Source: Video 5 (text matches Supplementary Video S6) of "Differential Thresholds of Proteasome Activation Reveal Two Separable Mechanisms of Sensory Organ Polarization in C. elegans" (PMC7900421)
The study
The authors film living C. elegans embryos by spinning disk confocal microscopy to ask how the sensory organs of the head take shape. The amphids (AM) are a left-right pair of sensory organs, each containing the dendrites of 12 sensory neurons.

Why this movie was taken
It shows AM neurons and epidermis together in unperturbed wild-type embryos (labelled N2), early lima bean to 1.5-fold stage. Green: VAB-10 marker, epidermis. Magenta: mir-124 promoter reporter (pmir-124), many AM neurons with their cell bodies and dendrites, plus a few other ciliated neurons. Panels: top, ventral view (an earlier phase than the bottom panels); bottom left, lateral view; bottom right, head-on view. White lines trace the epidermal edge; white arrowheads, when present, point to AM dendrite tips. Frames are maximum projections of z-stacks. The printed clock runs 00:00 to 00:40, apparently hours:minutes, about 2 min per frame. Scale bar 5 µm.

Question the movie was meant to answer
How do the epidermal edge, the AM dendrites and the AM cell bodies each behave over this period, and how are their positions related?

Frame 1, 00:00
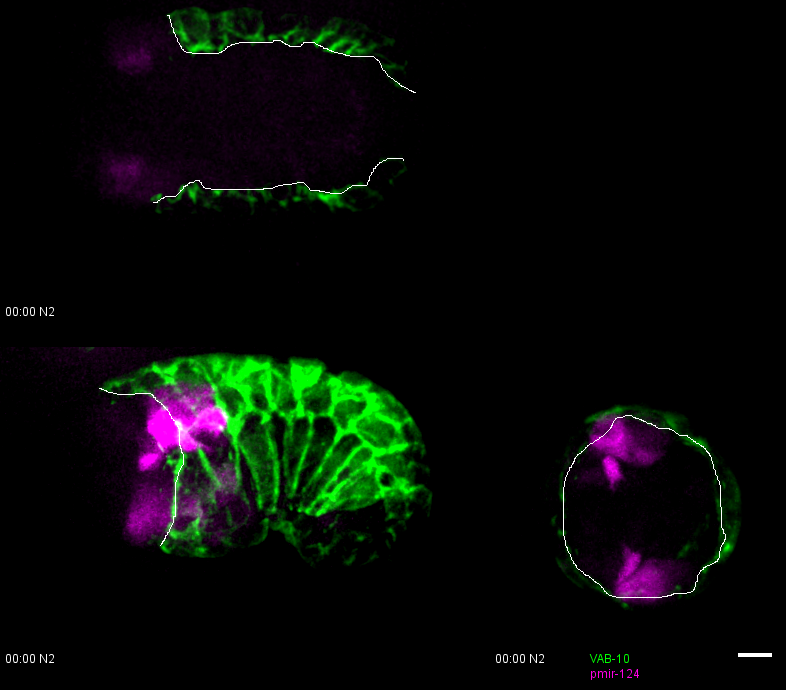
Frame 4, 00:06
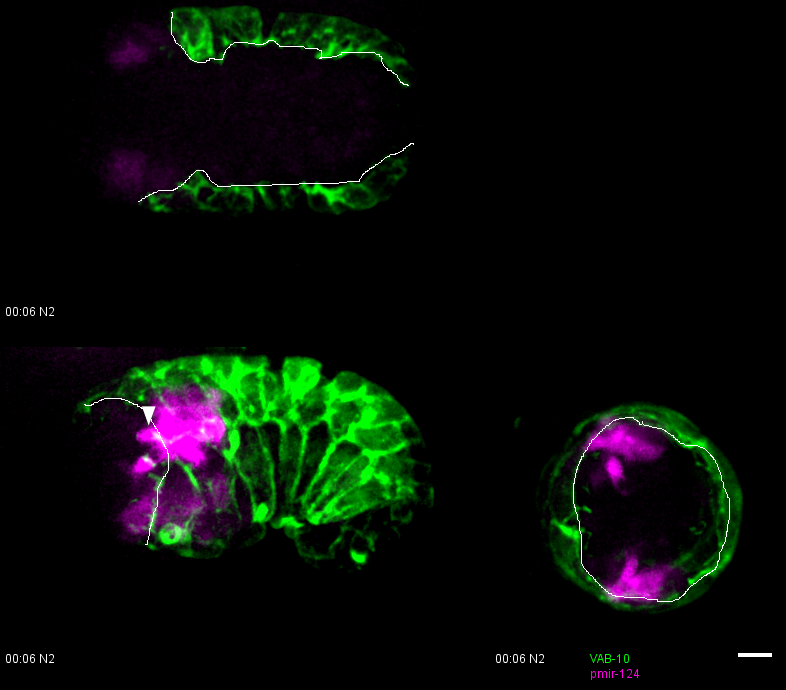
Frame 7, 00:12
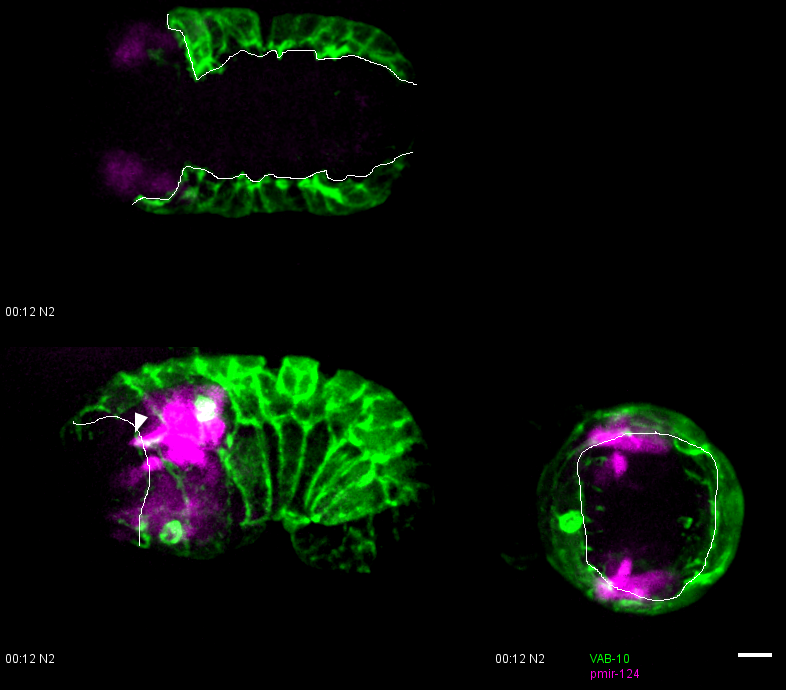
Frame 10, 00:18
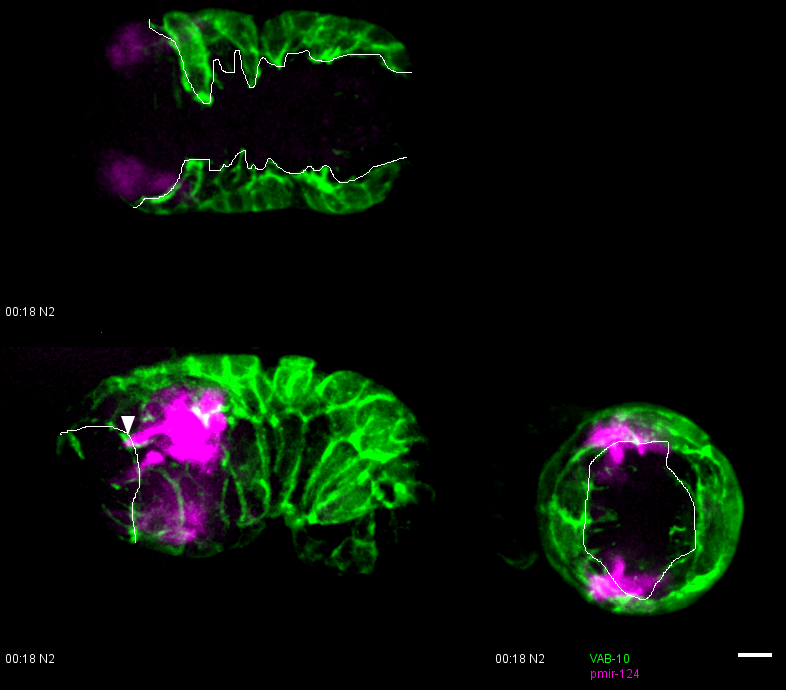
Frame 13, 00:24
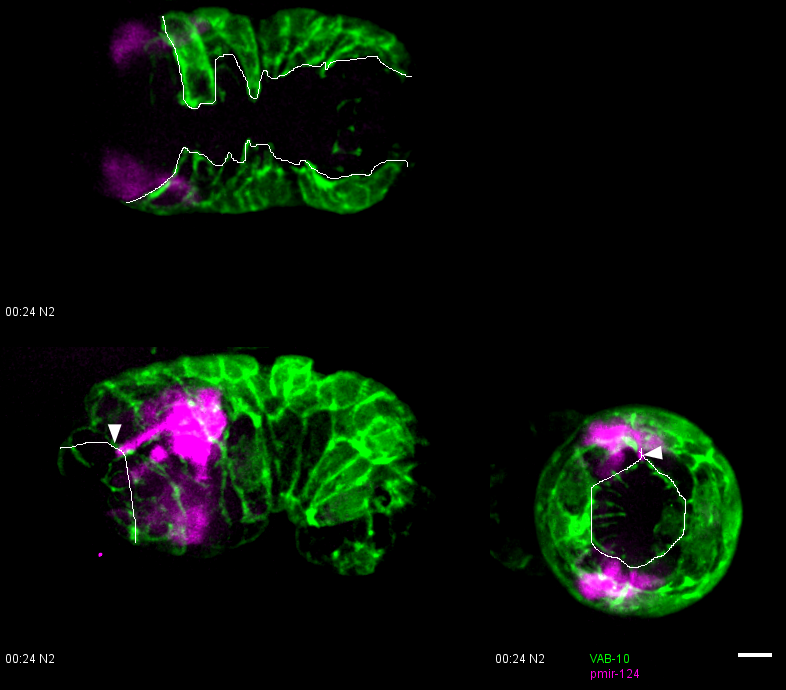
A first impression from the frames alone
A neighbouring neuronal lobe is overtaken by the epidermis, moves back and becomes rounder. Seen: this lobe starts near the same front as the amphid projection, then the edge passes over it and it ends about 2 µm or more farther back as a compact rounded body. The nearby amphid tips move the opposite way. Inference: it may be an unattached process that retracts, a cell body displaced rearward, or another ciliated neuron following its own programme. It is an internal control showing that being near the edge does not suffice for carriage.

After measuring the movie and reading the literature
One head neuron slips backward as skin advances
In one worm embryo, a small labelled body just below the main head sense organ is passed by the advancing skin and ends about 3 micrometres farther back while the sense organ's tips move forward; in a second, control-injected embryo a similar body is left behind but hardly moves back.

As skin covers the worm embryo's head, amphid dendrite tips ride forward with its edge while their cell bodies are reported to stay put. The first reader saw a separate labelled lobe, just ventral to the amphid bundle, do the opposite.

What cannot be tested comes first: there is no 3D stack, no membrane or lineage label and no junction marker, so identity, mechanism and contact with the edge are open.

In the one lateral panel the movement is clear. The lobe starts at the same front as the young amphid projection, is crossed by the drawn edge at 10-12 minutes, and ends 2.8 µm farther back and 1.7 µm more dorsal. The amphid tip advances about 3.4 µm, and drift of the posterior epidermis is 0.7 µm the other way.

The head-on panel gives only half a confirmation. The gap between the two lobes widens from 10.7 to 15.3 µm by frame 15, but mainly because the top lobe withdraws 3.4 µm; the lower lobe moves 1.2 µm together with its own outer border. Pitch or a change of depth is therefore not excluded.

The rounding is insecure. The lobe is compact from the first frame, roundest in frames 13-16, and later confused by saturation and an overlapping fainter cell. That fainter cell's front, and ventral labelled signal, also shift back, so the lobe may be taking part in a wider rearrangement (inference).

In Video_8, two of five embryos were tracked. The control-injected one has a similar lobe that is left behind as the tip advances, but its net rearward move is 0.4 µm, none relative to the cluster's rear border, which speaks against active retreat. In a mildly RPN-6.1-depleted embryo a rod-shaped body's centre moves 2.6 µm back.

The best reading, about even odds, is a neuron body displaced rearward because it is not carried by the edge. A process drawn into the amphid cluster is the main rival, since a neck joins the two early on. The reporter marks IL1 as well as amphid neurons, yet the lobe is as bright as the amphids, so identity is unresolved. The internal-control argument is not established.

The source shows the lobe unmarked in Figure 3; its passages and Figure 4C do not treat it. Figure 5 was not opened. Rearward movement of head sensory cell bodies is known from sparse labelling of amphid, URB, CEM and ILso cells, and retrograde extension from BAG and URX. What is left is a modest instance in one wild-type embryo.

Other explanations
1. A process or trailing part of an amphid neuron drawn into the cluster, about 25%. For: neck between lobe and cluster in early frames and in the lower head-on lobe; a hook links the rod's rear to the amphid mass in the RPN-6.1-depleted embryo. Against: compact, bright, separate core through most of the movie.

2. Apparent motion from pitch, roll, or change of depth in a projection, about 20%. Against: drift is opposite; amphid tips in the same frames advance; the top head-on lobe withdraws from a fixed border. For: the two head-on sides are unequal and the bottom one follows its outer border; the control-injected embryo shows almost no net move; there is no 3D data.

3. Saturation or display artefact, about 5% for the movement, but a likely contributor to the apparent rounding: saturation falls late and a second cell overlaps.

The reader's use as an internal control for attachment is not established: closeness in projection is not contact with the edge.

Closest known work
Nearest: PMC5253673 (opened by passages): posterior soma migration with anchored dendrites in head sense-organ cells (amphid neurons and glia, URB, CEM, ILso). Same: head sensory cell bodies go back. Left as new: only that one labelled body, of unknown identity, does so beside the forward-towed amphid tips in one embryo as the skin edge passes.

PMC7900421 (source, opened by passages): same movie; stationary amphid bodies, towed tips; does not single out the lobe.

PMC6400498 (opened by passages): amphid tips carried by epidermis, bodies largely stationary then, moving back later. Differs: follows amphids.

PMC11151937 (review, opened by passages): BAG and URX grow by retrograde extension; the amphid rosette includes some non-amphid neurons.

PMC7044450 (BAG/URX): tried, not available.

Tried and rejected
Whole-embryo drift: rejected (opposite sign). Roll or pitch: weakened, not excluded, because the head-on sides are unequal. My own earlier statement that both head-on lobes withdraw was withdrawn: only the top one does so relative to its border. My earlier 1.3 µm for the control-injected embryo was measured from its minimum; the net is 0.4 µm. Front tracking in Video_8 merged with other signal (from frame 6-7), so only centres are used. Faint-cell peak tracking was contaminated by the lobe. Amphid centroid stability is partly imposed by my window. IL1 identity could not be tested.

